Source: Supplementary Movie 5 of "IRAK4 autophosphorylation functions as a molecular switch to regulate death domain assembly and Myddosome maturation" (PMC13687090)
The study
The authors use live TIRF microscopy to follow how the Myddosome, a signalling complex of MyD88 and IRAK-family kinases downstream of the IL-1 receptor, is built in mouse EL4 cells placed on supported lipid bilayers carrying IL-1β, and test what the IRAK4 kinase domain and its activity do in it.

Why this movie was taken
It compares normal IRAK4 with a kinase-inactive mutant. EL4 cells lacking MyD88, IRAK4 and IRAK1 (3xKO) were given back MyD88 (not visible here), GFP-tagged IRAK4 and mScarlet-tagged IRAK1. Top row: wild-type IRAK4. Bottom row: IRAK4-K213A/K214A. Columns, left to right: IRAK4 alone and IRAK1 alone (both in inverted grey, dark = more signal), then the merge (IRAK4 green, IRAK1 magenta; overlap looks white). The paper calls the spots puncta and treats them as assembling complexes. Frames are 3 s apart; the printed clock runs from 0 to 330 s. The red scale bar's length is not stated.

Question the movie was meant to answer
Does the kinase activity of IRAK4 affect whether, and for how long, IRAK1 is found at IRAK4 puncta?

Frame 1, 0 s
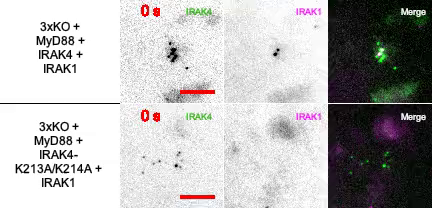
When IL-1β on the bilayer engages IL-1 receptors on an EL4 cell, the receptors recruit MyD88, whose death domains oligomerise and then bind the death domains of IRAK4 and, in turn, IRAK1. Earlier work shows that clustered IRAK4 trans-autophosphorylates and that activated IRAK1 becomes heavily phosphorylated and passes the signal to TRAF6. K213A/K214A removes lysines of IRAK4's ATP-binding site, so the mutant can still act as a scaffold but should not phosphorylate. If the scaffold is enough, IRAK1 should still arrive; if phosphorylation drives its release, it should stay longer; if activity is needed for capture or retention, IRAK1 should be rare or brief.

Assembly is already under way at clock zero. The wild-type cell has a tight group of bright IRAK4 puncta, and IRAK1 sits at two spots within it, while other IRAK4 puncta, including an isolated one nearby, lack detectable IRAK1. Kinase-inactive IRAK4 also forms puncta, here several scattered and mostly dimmer ones, so activity is not strictly required for its recruitment. None carries a clear IRAK1 spot, although diffuse IRAK1, probably cytosolic protein near the membrane, shows that IRAK1 is expressed. The mutant complexes may simply be younger or smaller, so one frame cannot separate failed recruitment from early assembly.

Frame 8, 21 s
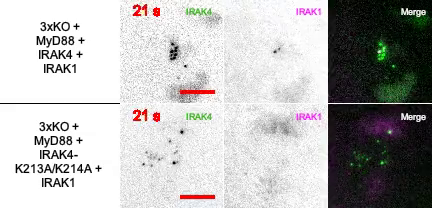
The two cells now diverge. In the wild-type cell, IRAK1 signal falls at complexes that keep their IRAK4: one IRAK1 spot is clearly weaker by 15 s and the other by 21 s, when the stronger has lost about a third and the weaker about half of its brightness, yet both remain distinct while the IRAK4 puncta around them separate into a more ordered group. Partial loss of IRAK1 without loss of the scaffold would fit phosphorylated IRAK1 being released, but mScarlet bleaching or a slight lift of the membrane could also dim bound IRAK1, and the IRAK4 display is too close to its ceiling in this cluster to exclude the lift.

The kinase-inactive cell keeps nucleating complexes. A new IRAK4 punctum appears at 3 s and brightens over the next several frames, and more faint puncta gather in the scattered group, so MyD88 probably goes on recruiting the mutant through death-domain contacts. None gains a distinct IRAK1 spot, even the growing one beside the diffuse IRAK1 patch. The brightest original punctum also lacks IRAK1 after 21 s, which weakens the idea that the mutant complexes were merely too young or small, without excluding a longer delay.

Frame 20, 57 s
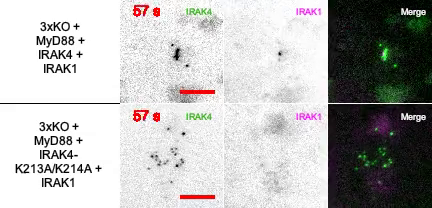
The wild-type complexes keep IRAK1 throughout, but its amount and distribution shift. The stronger original spot brightens again at 24–30 s and falls by 33–36 s, its partner is lost around 30 s, and a faint third spot shows from 27 s. IRAK1 is lowest around 36–51 s, still visible at one or more sites, and by 54–57 s one compact spot is bright again within the IRAK4 cluster. Bleaching alone cannot restore signal, so fresh IRAK1 may have bound. In other EL4 cells, however, IRAK1 in assembled Myddosomes did not recover within 60 s of photobleaching [PMC8105725], so rapid exchange is not the expected behaviour, and merging of spots or movement closer to the membrane may account for much of the change. Meanwhile the IRAK4 puncta draw into a dense, elongated cluster, perhaps as receptor-bound complexes are carried together, leaving two outliers without clear IRAK1.

Kinase-inactive IRAK4 continues to assemble: the scattered puncta sharpen, and new ones persist from about 39 s near the brightest upper complex and from about 48–51 s below the group. IRAK1 shows only faint, single-frame spots at that upper complex at 33 and 39 s, inside the diffuse patch, and one at 33 s below the group where no IRAK4 lies. Scaffold growth thus continues without stable IRAK1 capture, favouring a role for activity in recruitment or retention.

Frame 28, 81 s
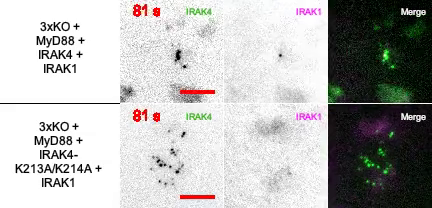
The wild-type Myddosome cluster keeps IRAK1 at one site without interruption, at a level that fluctuates about twofold. The IRAK1 spot halves at 60 s but stays distinct, is strong again at 66–69 s, weakens at 72 s and is compact and bright at 81 s, with a fainter neighbour around 66–75 s. Gain and loss of a few IRAK1 molecules would fit, but so would small changes in distance to the bilayer: the IRAK4 display is near its ceiling in this cluster, so its apparent steadiness cannot exclude them. Lasting occupancy is the firmer reading than repeated release. The IRAK4 cluster stays compact, the upper outlier dims, and the lower one draws closer, perhaps by receptor-linked transport.

Kinase-inactive IRAK4 still builds scaffolds: two or three puncta now sit below the group where one did, and the bright upper punctum elongates, possibly as neighbours join. IRAK1 remains in diffuse, shifting patches, without lasting spots at these puncta. More scaffold has therefore not brought stable IRAK1 occupancy in this cell so far.

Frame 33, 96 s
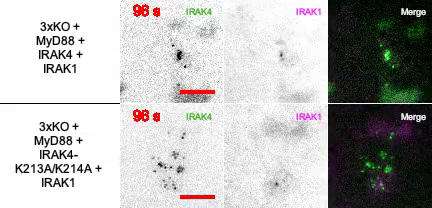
An IRAK1 spot now forms among the kinase-inactive complexes for the first time, but its link to IRAK4 is loose. A compact IRAK1 spot appears at 93 s between the lower IRAK4 puncta, with no detectable IRAK4 at its position, and at 96 s it is equally bright beside a newly visible, dim IRAK4 punctum. Death-domain contacts may therefore still allow capture without activity, although an IRAK1 particle passing close to the scaffold would look the same. Whether IRAK1 is retained is open, since two frames cannot set a dwell time, and the spot lies in a diffuse IRAK1 patch. More small IRAK4 puncta crowd around it by 96 s, so local assembly continues. The elongated upper punctum resolves into two by 90 s, arguing against neighbours having fused there.

In the wild-type cell, IRAK1 sits at two close sites from 84 to 93 s, the stronger dimming to about half by 87 s and recovering by 93 s, while the compact IRAK4 cluster persists. Occupancy is therefore shared between neighbouring complexes but not lost. The upper IRAK4 outlier, faint through 81 s, sharpens again at 84–90 s without clear IRAK1, so it had probably dimmed rather than disassembled.

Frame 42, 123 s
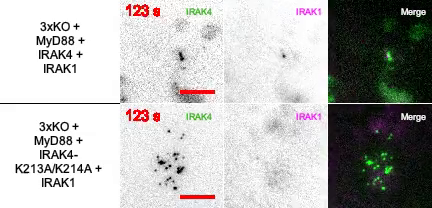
IRAK1 now dwells very differently at the two scaffolds. In the kinase-inactive cell, the compact IRAK1 spot seen at 93–96 s is gone by 99 s, leaving only diffuse IRAK1, while IRAK4 puncta remain at that site. If it was capture, it lasted less than 9 s, consistent with weak retention, although one event from perhaps a few molecules could also have ended by bleaching. The mutant scaffold persists: IRAK4 puncta sharpen and brighten through 123 s, including an upper one within a diffuse IRAK1 patch. Its overlap in the merge is not matched by a discrete IRAK1 spot, so it is not good evidence of binding.

In the wild-type cell, a compact IRAK1 spot stays on the IRAK4 cluster from 99 to 123 s, varying only moderately in strength; it is the site that has been continuously occupied since 54 s, about 70 s. Kinase activity thus probably stabilises IRAK1 association rather than simply driving its release. The nearby IRAK4 outliers fade where they are, the lower one from about 99 s with a brief return at 108–111 s and the upper one by 117–120 s, so they have disassembled, bleached or left the TIRF field rather than joined the cluster.

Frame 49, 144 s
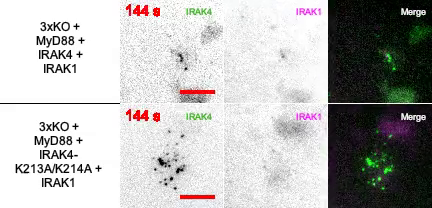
Wild-type IRAK4 still holds IRAK1, but less of it. The IRAK1 spot weakens by 126 s and stays faint yet recognisable on the cluster through 144 s, slightly clearer around 138 s. The same site has therefore kept some IRAK1 for about 90 s since 54 s, though gradual release and mScarlet bleaching could both explain the dimming. The IRAK4 scaffold rearranges as well: the compact cluster resolves into a short row of puncta, and an IRAK4 punctum brightens below it at 141–144 s without clear IRAK1. It lies where the lower outlier had faded, so it is more likely that complex regaining signal than a fragment split from the cluster.

The kinase-inactive cell keeps its many IRAK4 puncta, with their brightness shifting among neighbours, but none gains a sustained IRAK1 spot. Diffuse IRAK1 spreads beside the upper puncta by 141–144 s, probably as more cytoplasm nears the bilayer, without visibly concentrating on them. Local shortage of IRAK1 is thus an unlikely explanation there, which favours poor capture or retention.

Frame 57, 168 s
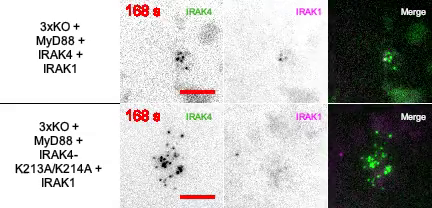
A wild-type complex now loads IRAK1 onto IRAK4 that was already in place. IRAK1 persists at the older site from 147 to 159 s; then a new spot appears abruptly at the cluster edge at 162 s and peaks at 165 s. The IRAK4 punctum under it has been clear since 156 s, about 6 s earlier, which fits scaffold first and IRAK1 second. IRAK4 did not rise together with the new spot, so fresh binding is more likely than movement toward the bilayer, and bleaching cannot produce it. Three IRAK1 spots share the cluster from 162 s, the new one strongest through 168 s. The short row of IRAK4 puncta opens into a compact group of several, while the separate lower punctum still lacks clear IRAK1, so occupancy differs between neighbouring complexes.

Kinase-inactive scaffolds persist, and the two upper IRAK4 puncta strengthen without gaining IRAK1 spots. The diffuse IRAK1 beside them fades by 165 s, probably as cytoplasm moves away from the bilayer. A compact IRAK1-channel spot appears at 156 s and stays through 168 s, but it lies well away from the IRAK4 puncta, so it is not evidence of Myddosome capture; it may be an aggregate or a fluorescent particle. It does show that a compact signal lasting at least 12 s can be detected in this channel.

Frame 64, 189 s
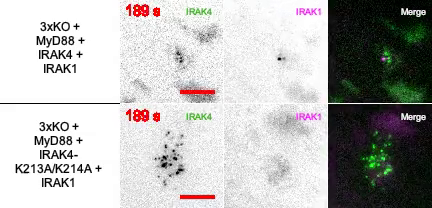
Wild-type complexes are now loading IRAK1 strongly. The older, inner site brightens about threefold between 171 and 174 s and the edge site continues to rise to 183 s, with a weaker third site until about 177 s. Two compact spots remain side by side through 186 s, then the inner one drops to about a third and the edge one dominates at 189 s. IRAK4 across the cluster stays nearly level, so a gain caused only by movement of the whole cluster toward the bilayer is unlikely, and fresh binding is favoured. At 189 s the edge spot is rich in IRAK1 but poor in IRAK4; strong IRAK4 lay there at 186 s, so a single frame is weak evidence that the scaffold has gone. The lower IRAK4 punctum fades at 186–189 s without moving into the cluster.

Kinase-inactive IRAK4 keeps its many puncta, more of them resolved individually, yet none gains a lasting IRAK1 spot even as diffuse IRAK1 returns beside the upper ones by 186–189 s. The off-target IRAK1 spot is gone by 174 s.

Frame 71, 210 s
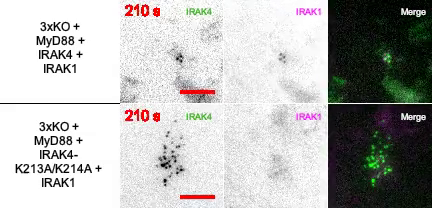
IRAK1 at the wild-type edge site declines until its share matches that of its neighbours. The edge spot stays dominant through 204 s, with weaker spots beside it that are clearest at 195–198 s, and then falls by about half by 207–210 s. At 210 s, about four small IRAK1 spots of similar strength lie within the compact IRAK4 cluster, and most overlap it. The neighbours do not gain as the edge loses, so this is dimming at one site, by partial release, bleaching or a small lift from the bilayer, rather than visible redistribution. IRAK4 is clear again at the edge site at 192 s and 198–204 s, so its poor signal at 189 s was not lasting loss of scaffold. A lower IRAK4 punctum, visible again at 192–204 s, still lacks clear IRAK1, so neighbouring complexes continue to differ in occupancy.

Kinase-inactive IRAK4 keeps its scaffold, with the lowest puncta becoming more prominent from 195 s and a weak, intermittent punctum appearing far above the group. A faint IRAK1 speck at one upper punctum at 192 s does not last, and the diffuse IRAK1 fades. Scaffold persistence thus still does not bring stable IRAK1 occupancy.

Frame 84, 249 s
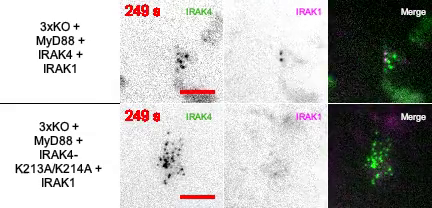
Wild-type complexes hold IRAK1 at two lasting neighbouring sites while strong IRAK4 scaffold beside them stays unloaded. The edge site recovers from its low at 210 s to full strength by 219 s, and with the site above it remains recognisable through 249 s; the upper one weakens around 231–246 s and then recovers. The edge site has not moved since IRAK1 first appeared there at 162 s, so it has now been occupied for almost 90 s. It overlaps IRAK4 clearly at first and less by 240–249 s; the upper is IRAK4-poor. IRAK1 may therefore outlast detectable IRAK4, though GFP bleaching could contribute. From 219 s the lower IRAK4 punctum becomes the brightest in the cell and from about 237 s the one next to it brightens, yet neither shows more than a flicker of IRAK1. The lower one occupies a place where IRAK4 was seen repeatedly before, so age alone does not explain its lack of IRAK1. A further IRAK4 punctum flashes on the far side at 249 s.

Kinase-inactive IRAK4 maintains its many puncta, with the lowest ones dimming by 249 s. A weak IRAK1 spot lies on a bright punctum at 228–231 s and is gone by 237 s; no other discrete spot persists amid the diffuse IRAK1, so the contrast in IRAK1 dwell time between these two cells strengthens.

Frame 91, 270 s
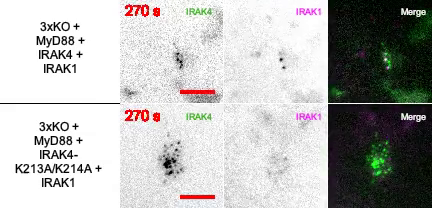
Wild-type complexes keep IRAK1 at one site while a neighbouring scaffold loads it. Of the two IRAK1 spots at 249 s, the upper fades unevenly until only a trace remains by 264–270 s, whereas the edge one persists and coincides strongly with IRAK4 by 267–270 s; its occupancy since 162 s now approaches 110 s. A further IRAK1 spot builds on the lower IRAK4 punctum, faint at 261–264 s, distinct at 267 s and strong at 270 s. That punctum had carried strong IRAK4 since 219 s with at most flickers of IRAK1, so the scaffold preceded sustained loading by about 45 s. In other EL4 cells IRAK4 joins MyD88 after about 14 s on average and IRAK1 after about 41 s, with wide spread [PMC8105725], so both a short and a long delay are plausible. IRAK4 at this punctum dims as IRAK1 rises. The IRAK4 punctum that flashed on the cluster's other side is gone by 252 s, leaving a row.

Kinase-inactive puncta draw into a denser centre by 270 s. Diffuse IRAK1 strengthens beneath them at 255–258 s, then breaks into faint specks without a sustained spot, so nearby IRAK1 is again not stably captured.

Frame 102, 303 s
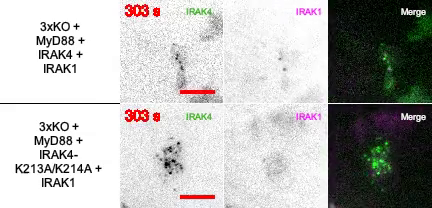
Wild-type complexes keep IRAK1 at their newly loaded site while overall occupancy declines. The lower IRAK1 spot, distinct since 267 s, peaks at 285–288 s, weakens clearly from 297 s and is still recognisable at 303 s, giving about 36 s of occupancy. The edge spot fades steadily from 273 s to under half by 300–303 s while IRAK4 remains there, as expected for bleaching or slow release from a scaffold that is not being refilled; the site just above it shows a second faint spot around 288 s. IRAK4 is sparse at the lower site around 279–288 s but overlaps IRAK1 again by 303 s, so IRAK1 outlasting weak IRAK4 need not mean that the scaffold was lost. The IRAK4 row lengthens by 303 s as the diffuse IRAK4 below it, with only faint IRAK1, brightens, probably because that part of the cell or a neighbour has moved closer to the bilayer.

Kinase-inactive IRAK4's dense centre resolves into separate puncta from about 282 s, so the earlier crowding was not lasting fusion. Diffuse IRAK1 lies beneath them throughout; faint specks coincide with IRAK4 puncta at 276 and 288 s, each for a single frame. Access without stable capture continues.

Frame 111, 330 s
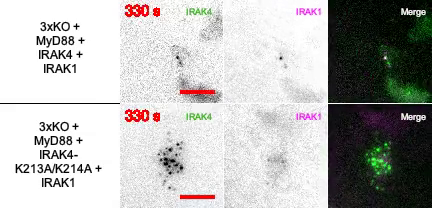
The wild-type edge complex regains IRAK1 at the end of the movie. Its signal, weak from 312 to 321 s, roughly trebles over the last 9 s to a strong, compact spot on bright IRAK4 at 330 s. IRAK4 was at least as bright there at 312–318 s when IRAK1 was weak, so movement toward the bilayer alone is a poor explanation and new IRAK1 binding is favoured. IRAK4 was faint there only at 324 s, so brief IRAK4-poor moments are weak evidence that IRAK1 outlasts its scaffold. IRAK1 has been detectable at this site since 162 s, almost 170 s. The lower IRAK1 spot flickers but lasts to the end, about 60 s after it became distinct. The diffuse IRAK4 below joins a larger patch, so it could belong to a neighbouring cell.

Kinase-inactive IRAK4 keeps its dense puncta and gains a few below the group from 312 s, yet the underlying IRAK1 stays diffuse or forms faint specks. In these two cells, activity is dispensable for IRAK4 assembly and perhaps for brief IRAK1 contact but probably supports lasting IRAK1 association. The mutation could also alter IRAK4's conformation, so lost phosphorylation is not proven as the cause.

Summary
IL-1β-bound receptors recruit MyD88, whose death domains gather IRAK4 and then IRAK1; this order and the downstream phosphorylation are known from other work. At 0 s the wild-type cell already holds a tight IRAK4 cluster with IRAK1 at two spots. IRAK1 then fluctuates on this scaffold but is never lost from it: lower around 36–51 s and 126–144 s, strong at 174–204 s, at two sites by 249 s, and strong again on IRAK4 at 330 s. One site stays occupied from 54 s into the 170s, a second from 162 s to the end (almost 170 s) and a third for the last 60 s. The second and third gain IRAK1 on IRAK4 that was there first, by about 6 s and 45 s. Some brightening favours added IRAK1, since bleaching cannot restore signal, but fast turnover is not shown; IRAK1 in assembled EL4 Myddosomes did not recover within 60 s of photobleaching [PMC8105725]. The IRAK4 cluster rearranges and is smaller by the end.

Kinase-inactive IRAK4 starts as a few scattered puncta, roughly doubles in number by about 90 s and then stays a dense group. IRAK1 lies diffusely nearby; the clearest spot among these puncta, at 93–96 s, is gone by 99 s, and weaker contacts, as at 192, 228–231 and 288 s, last one or two clear frames.

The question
The movie answers largely yes for these two cells. By one detection threshold, about 44% of wild-type IRAK4 puncta, counted frame by frame, carry IRAK1, against about 5% of kinase-inactive ones, slightly above the 1–2% found beside them. Wild-type sites keep IRAK1 for one to almost three minutes, mutant contacts for seconds. IRAK4 activity is thus not needed for IRAK4 assembly, and perhaps not for brief contact, but it appears to support both how often and how long IRAK1 is found there. The companion movies agree: IRAK1 is rare at IRAK4 lacking its kinase domain and at another inactive mutant, D329A, and a phosphomimetic change restores it to D329A. That rescue points to IRAK4 phosphorylation, or the conformation it sets, rather than phosphorylation of IRAK1. By contrast, an IRAK4 inhibitor increased MyD88–IRAK1 association in LPS-treated macrophages [PMC6166714], so receptor, cell type, or an inhibited versus a mutated kinase may matter. One cell per genotype, separately scaled displays, bleaching, unmeasured expression and 3 s sampling limit this movie.

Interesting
Kinase-inactive puncta multiply over the first 90 s, while the wild-type cluster shrinks. Activity, or the IRAK1 it helps retain, might limit nucleation or promote IRAK4 turnover. Confidence is low, because stimulation time, expression and bleaching may differ, and in EL4 cells an IRAK4 inhibitor did not change MyD88 oligomer size or lifetime [PMC8105725]. Counting puncta from first contact in many expression-matched cells, with and without inhibitor, and in cells lacking IRAK1, would test it.

Neighbouring wild-type complexes differ in loading: the lower IRAK4 punctum lacks clear IRAK1 at 168 s and through 249 s but gains it at 267 s, whereas the edge one loads within seconds at 162 s. A slow step, such as reaching a threshold size or phosphorylation state, may license IRAK1 binding. Confidence is moderate for the difference and low for the cause, since the lower punctum fades at times. Tracking with calibrated IRAK4 copy number would help.

IRAK1-rich sites are sometimes IRAK4-poor. Single frames such as 189 s recover at once, but the edge site holds steady IRAK1 over weaker IRAK4 from about 240 to 264 s before IRAK4 returns. Confidence is low that IRAK1 outlasts its scaffold. Swapped fluorophores and FRAP would test it.

